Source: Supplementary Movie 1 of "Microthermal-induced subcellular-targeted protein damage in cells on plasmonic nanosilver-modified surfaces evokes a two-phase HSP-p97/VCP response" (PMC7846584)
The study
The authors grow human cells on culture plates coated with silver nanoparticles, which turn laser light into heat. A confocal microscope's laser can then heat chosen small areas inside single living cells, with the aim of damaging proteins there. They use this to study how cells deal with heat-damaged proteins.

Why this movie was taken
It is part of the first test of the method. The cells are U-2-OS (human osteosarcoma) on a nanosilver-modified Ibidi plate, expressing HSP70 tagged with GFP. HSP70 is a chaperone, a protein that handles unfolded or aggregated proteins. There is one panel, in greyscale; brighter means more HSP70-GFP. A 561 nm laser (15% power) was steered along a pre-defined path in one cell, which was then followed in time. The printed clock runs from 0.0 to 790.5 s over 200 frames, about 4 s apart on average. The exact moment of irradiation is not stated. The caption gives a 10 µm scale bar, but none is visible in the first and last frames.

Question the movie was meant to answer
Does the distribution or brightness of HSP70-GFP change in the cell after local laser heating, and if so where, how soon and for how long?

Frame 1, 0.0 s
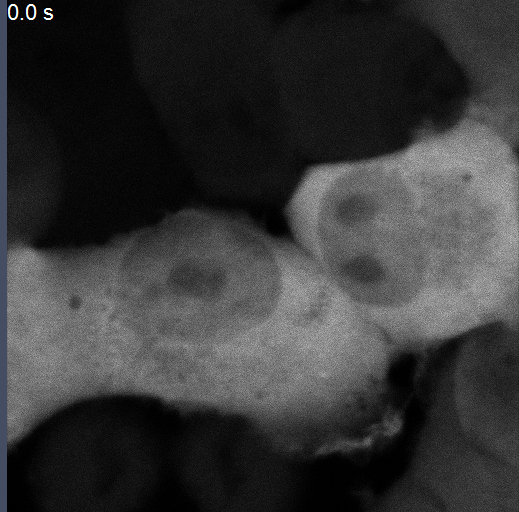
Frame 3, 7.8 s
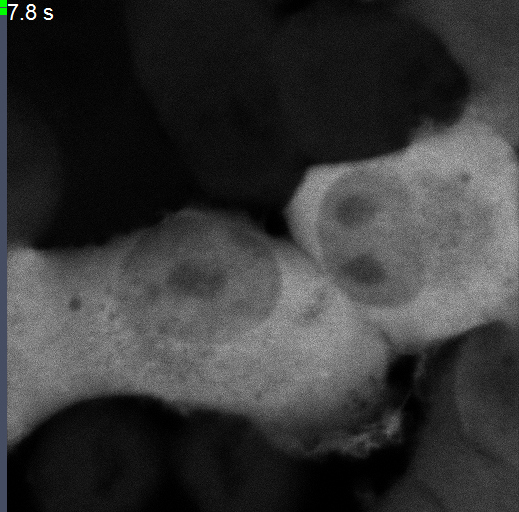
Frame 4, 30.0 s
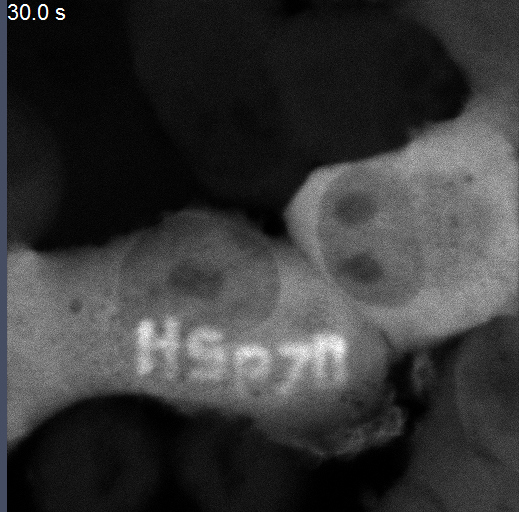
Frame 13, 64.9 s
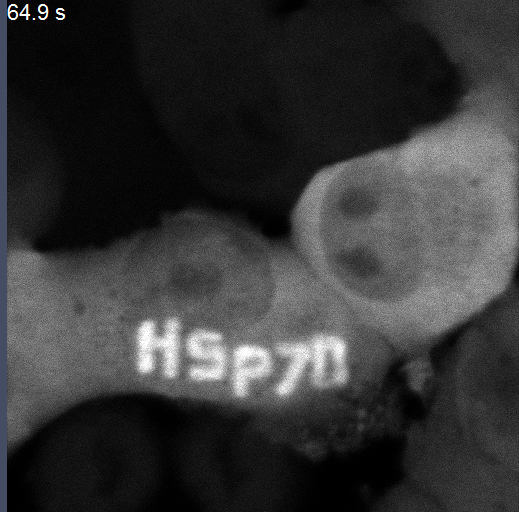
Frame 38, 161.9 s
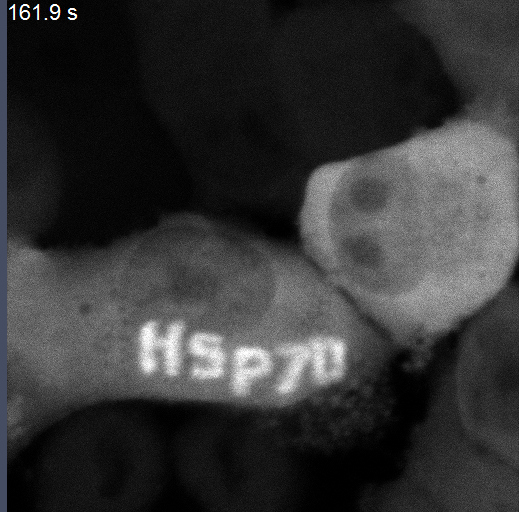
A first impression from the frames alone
The unheated neighbour starts contracting within tens of seconds of the heating, first on its far side. Seen: between 37.7 and 61.0 s the neighbour's far lower margin pulls inward. This precedes the dark gap that opens along the contact from about 96 s. The cell then brightens, its nucleoli shift away from the treated cell, and small beads remain along its far upper margin. No HSP70 pattern forms in it. Known: Rho-actomyosin contraction can follow a calcium rise or extracellular ATP within seconds to minutes. Inference: the heated cell may have sent a mechanical or chemical signal (ATP, calcium, loss of pull at the contact), so the neighbour responds without visible protein damage of its own. A far side that moves first would fit whole-cell contraction better than simple release at the contact. Only three frames precede heating, so coincidence, residual heat or imaging light remain possible.

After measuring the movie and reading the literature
Unheated cell retracts beside a laser-heated cell
When a laser heats small lines inside one cell, the one bright, untouched cell pressed against it starts pulling in an edge by the first picture after heating, resembling a "bystander" response the authors showed their reviewers but left out of the article.

What cannot be tested comes first. There is one movie, one heating event, 7.8 s of baseline, no sham field and no calcium, ATP or ROCK test. The retraction is seen; its cause is inferred.

The bright cell touching the heated one does pull back. Its lower-right margin is still to half a pixel in three frames before heating and has moved 8 px at the image edge in the first frame afterwards (30.0 s). It travels 42 px there, about 6 µm, half of it by 45 s; nearer the heated cell the travel shrinks to 12 px. The 22 s pause matches the 18-26 s needed to draw letters, so onset is earlier than the first reader thought. No 10-frame interval after frame 24 matches the early travel at any of four margin columns, although the cell retracts again, more slowly, later.

It is 1 of 7 tracked unheated cells. The other six shift at most 4 px by frame 14, in different directions, which excludes drift in that minute. They are not still for ever: the top cell has moved 11 px by frame 57. A lower-left cell next to the heated one shows no comparable early response.

'Far side first' is only partly right. The gap at the contact does darken later, over frames 14-30. But the nucleolus and contact-side cytoplasm move in the same first frames, the order along the margin is not clean, and a gap shows only once two abutting cells have parted. The upper margin moves outward by about 10 px. This is retraction of one corner with a shift and rounding, not uniform shrinkage. Much of the later brightening is shared by the whole field.

A signal or pull from the heated cell is the best reading, at about 65%. Coincidence comes next. Direct heat is less likely: the most mobile corner lies about 23 µm from the letters, no HSP70 pattern forms, and motion outlasts the laser. Laser-wounded cells elsewhere raise calcium in neighbours within tens of seconds, which makes such a signal plausible but not shown here.

It is not new to the authors. The article is silent, and Supplementary Fig. 2a shows this neighbour without comment, under a legend naming H1299 cells, in conflict with the movie's U-2-OS. The published Peer Review File, however, describes reproducible bystander effects, shows contacting cells changing shape within seconds of heating, and explains why the claim was withdrawn from the abstract. This movie adds timing and an uneven edge pattern in one surviving cell.

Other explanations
1. Coincidental retraction by a motile cell (about 17%). For: 7.8 s baseline, n=1, a ruffle already moving, a second slower retraction later. Against: travel of frames 4-14 not matched by any later 10-frame interval at four margin columns. Those intervals overlap, come from one cell and also follow the heating, so this is weak support.

2. Direct heat reaching the neighbour (about 10%). For: contact lies about 30 px (about 4 µm) from the last letter; no temperature map of this field. Against: most mobile corner lies about 165 px (about 23 µm) away, no HSP70 pattern, motion goes on 40 s after the laser stopped, while micrometre-scale heat in water disperses in milliseconds (established knowledge).

3. Imaging light on the silver layer (about 6%). For: the whole field is scanned, and other cells do move later, the top cell by 11 px at frame 57. Against: those moves are late and slow, six other cells shift at most 4 px by frame 14, and the small-square series in Fig. 2b shows no gross retraction in 80 s.

4. Passive pull or release through the contact: a form of the best explanation, not separable here. The treated nucleus moves away from the neighbour; but largest early travel is at the far corner.

5. Drift or focus change (below 2%): reference cells move little and in different directions; nucleolus pattern correlation 0.98 across the pause.

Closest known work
Nearest: PMC7846584 itself (opened, with figures, supplements and peer review file). Same method and phenomenon: fast shape change of untargeted cells touching a heated one. Differs: NPL4-GFP U-2-OS, small square and 'robust' dose, one bystander dies, no measurement. Left as new: only the timing and uneven edge travel in one further cell.

PMC7029045 (passages read): laser wounding of one keratocyte raises calcium in neighbours within a 50 s recording; ATP and gap junctions tested. Differs: membrane tear, calcium readout, no retraction in the passages read.

PMC2857883 (not opened; search abstract only): ATP-dependent calcium waves in epithelial cancer cells. Differs: no heat, no shape change mentioned.

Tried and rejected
- 'Outlying cells barely move' holds only for the first minute; it was narrowed after tracking six cells with a larger window.
- Late brightening as a sign of contraction: largely shared with background and another cell at frame 45.
- Nucleolus tracking after about frames 18-22 hit the search limit or lost correlation; vacuole tracking unreliable.
- Relative-threshold line scans failed on two lines; replaced by fixed-threshold columns.
- Optical flow is coarse; used for direction only.
- First tracking script failed on a library argument.
- Eight literature searches found no other report of neighbour retraction after microheating; weak evidence of absence.

